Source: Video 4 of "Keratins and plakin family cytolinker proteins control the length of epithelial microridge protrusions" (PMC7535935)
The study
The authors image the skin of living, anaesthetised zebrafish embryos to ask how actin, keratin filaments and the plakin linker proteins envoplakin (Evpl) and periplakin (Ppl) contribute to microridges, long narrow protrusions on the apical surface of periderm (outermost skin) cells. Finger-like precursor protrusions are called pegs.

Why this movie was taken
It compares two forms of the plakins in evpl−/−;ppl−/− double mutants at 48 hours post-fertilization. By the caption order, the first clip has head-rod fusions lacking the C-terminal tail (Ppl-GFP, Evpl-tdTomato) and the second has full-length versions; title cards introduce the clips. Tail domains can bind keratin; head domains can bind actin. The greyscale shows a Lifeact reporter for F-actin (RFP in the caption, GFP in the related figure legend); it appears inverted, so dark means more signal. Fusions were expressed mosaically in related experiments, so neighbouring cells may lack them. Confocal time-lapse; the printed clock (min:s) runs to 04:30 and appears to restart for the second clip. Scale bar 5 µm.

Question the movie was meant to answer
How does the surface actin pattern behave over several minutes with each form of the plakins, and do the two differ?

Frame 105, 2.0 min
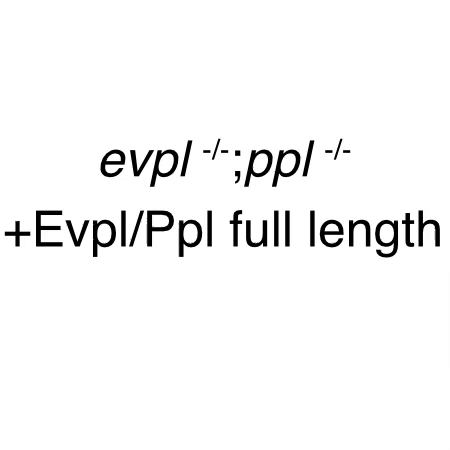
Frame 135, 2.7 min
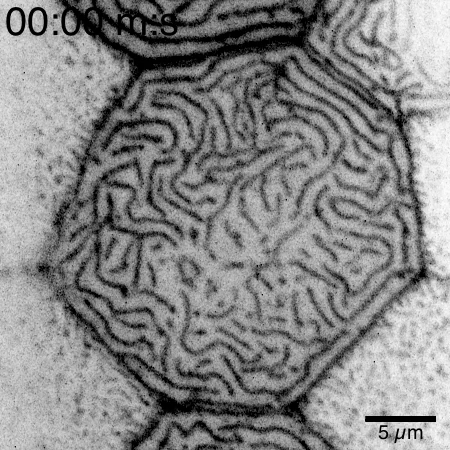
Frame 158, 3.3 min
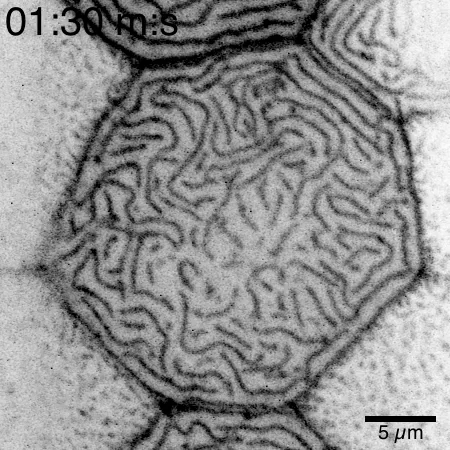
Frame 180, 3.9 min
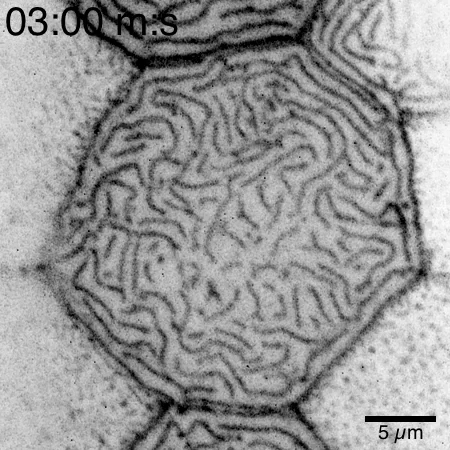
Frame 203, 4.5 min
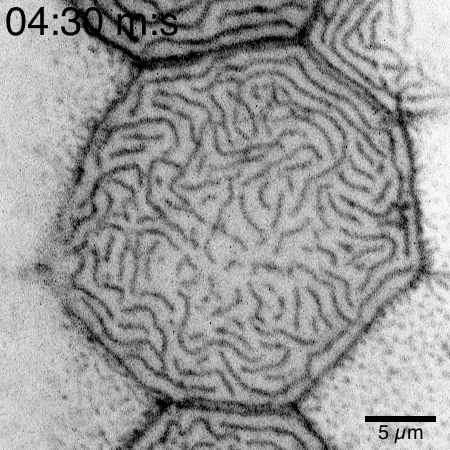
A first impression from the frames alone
Actin is perpendicular to the border on the peg-bearing side but parallel to it on the ridge-bearing side. Seen: short actin spikes fringe the outer side of the central cell's borders, pointing roughly at right angles into the peg-bearing neighbours, in all time points. Just inside the same borders, the central cell's ridges run parallel. No clear fringe is visible at the borders with the ridge-bearing cells above and below, where parallel ridges occupy both sides. In the head-rod clip, the cell below also has short rods roughly perpendicular to its upper border. Inference: the junction may orient surface actin in both states, with the direction switching from perpendicular to parallel when protrusions become long ridges or full-length plakins are present. Alternatively, the spikes may be thin protrusions of the central cell reaching over or under its neighbours, which would be a different structure from pegs.

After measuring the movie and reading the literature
Short actin teeth at some skin-cell borders
In the one ridge-covered zebrafish skin cell filmed, short actin teeth jut into the dotted neighbours along some of the shared borders, clearly perpendicular on 2 of 6 measured stretches and only modestly more so than image blur would give, and they do not show that borders switch ridge direction.

Two tests that this idea needs could not be run: actin labelled in only one of two touching cells, and a depth series. A third, against simple blur, came out weak. The evidence is one rescued cell.

That cell has regained long microridges and sits among neighbours that have either ridges or only pegs. The first reader saw actin spikes pointing into the peg-bearing neighbours and ridges running along the border just inside, and proposed that the junction orients actin and flips its direction when ridges form.

The inside half holds: about 0.6-1.1 um from the border, ridges run parallel on 6 of 6 measured stretches (-0.42 to -0.79, where -1 is parallel). Closer in, only 3 of 6 do.

The outside half holds in part. Teeth can be seen on the right and lower-right borders at all ten time points, and on the upper left. Only 2 of 6 stretches, middle left (+0.76) and lower right (+0.58), are more perpendicular than random lines through their own peg fields. Against a beaded junction simply blurred outward they are 1.7 and 1.1 standard deviations above, and no stretch passes two. The lower-left border, which also faces pegs, is parallel (-0.39). In favour of real teeth, they barely follow bright spots on the junction and persist for 30-60 s; on the middle left, however, they do not outlast ordinary pegs at 60 s or beyond.

The proposed switch is not supported. No cell changes state in the movie. In the paper's Figure 6A a fully rescued cell has several long ridges meeting a peg-bearing neighbour end-on, so ridges and full-length plakins do not force parallel order. In wild type at 24 hours, 2 of 7 outer borders have perpendicular pieces, one of them clearly above blur; in the head-rod clip none of 6 is.

Ownership is inferred. In Figure 6A, outward teeth carry the actin/Evpl colour without visible Ppl-GFP, which marks the rescued cell's ridges, and the Evpl-only edge in another figure is nearly smooth. This favours the neighbour but leaves plakin-free protrusions of the ridge cell possible.

The paper shows such borders but neither reports nor plots orientation at them in what I read. The nearest paper opened describes longer ridges along the cell periphery and parallel order with age, not border teeth. What remains new is small: patchy teeth across some borders of one cell, not yet separated firmly from blur.

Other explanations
(1) Mainly blur of a beaded junction plus randomly placed pegs, about 28%. For: reproduces the right and upper-left stretches and the head-rod borders, and no stretch exceeds it by 2 SD. Against: middle left and lower-right are 1.7 and 1.1 SD above it; teeth correlate weakly with junction beading; they persist 30-60 s.
(2) Plakin-free lateral or basal protrusions of the ridge-bearing cell, about 17%. For: they touch its bright edge and appear beside pale neighbours. Against: no visible Ppl-GFP in teeth in Fig. 6A, smooth Evpl edge; not excluded.
(3) The first reader's switch, junction orienting actin and flipping it when ridges form, about 3%. Against: lower-left peg side is parallel (-0.39); one fully rescued cell in Fig. 6A has several ridges meeting a peg-neighbour border end-on. The movie never shows a cell changing state, so a switch is not directly testable here.
(4) Line-scan jitter, about 2%: teeth follow the diagonal lower-right border's normal.
Channel mixing is a caveat, not a rival: Lifeact is RFP in the caption and GFP in the legend, so plakin fluorescence may enter the grey channel of expressing cells.

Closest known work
Nearest opened: PMC10238495 (keyword passages). Same: zebrafish periderm microridge patterns near cell edges; it says yolk cells have short ridges centrally and longer ones along the periphery, and that ridges organise in parallel by 96 hpf. Different: no border teeth and no angle to the border in the passages seen. PMC7535935 (source, opened): same images; ridge length and stability, no orientation at borders. PMC4309568, PMC6704121, PMC4895443, PMC6975926: openings only, not opened. van Loon et al. 2020, cited by the source for pegs and contraction, was not returned by the searches. Left as new: only the short teeth across some mixed borders; parallel ridges near the edge are plainly visible in the source figures.

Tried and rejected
Gradient-energy index: weak and biased by the bright border; replaced by a line-orientation index (a check crashed). Whole-left-border trace missed the bowed border and was split into three. Time points as independent samples: rejected. Persistence at 240 s: close to the reversed-profile null. Wild-type inner bands as proof of two coexisting zones: downgraded. At 24 hpf, 3 of 7 inner borders are +0.35 to +0.49 at 5-12 px and negative at 14-24 px, but the inner side was never tested against the blur null. Figure pixels could not be measured in the sandbox. My earlier wording that two stretches are well above the blur null was too strong (1.7 and 1.1 SD).

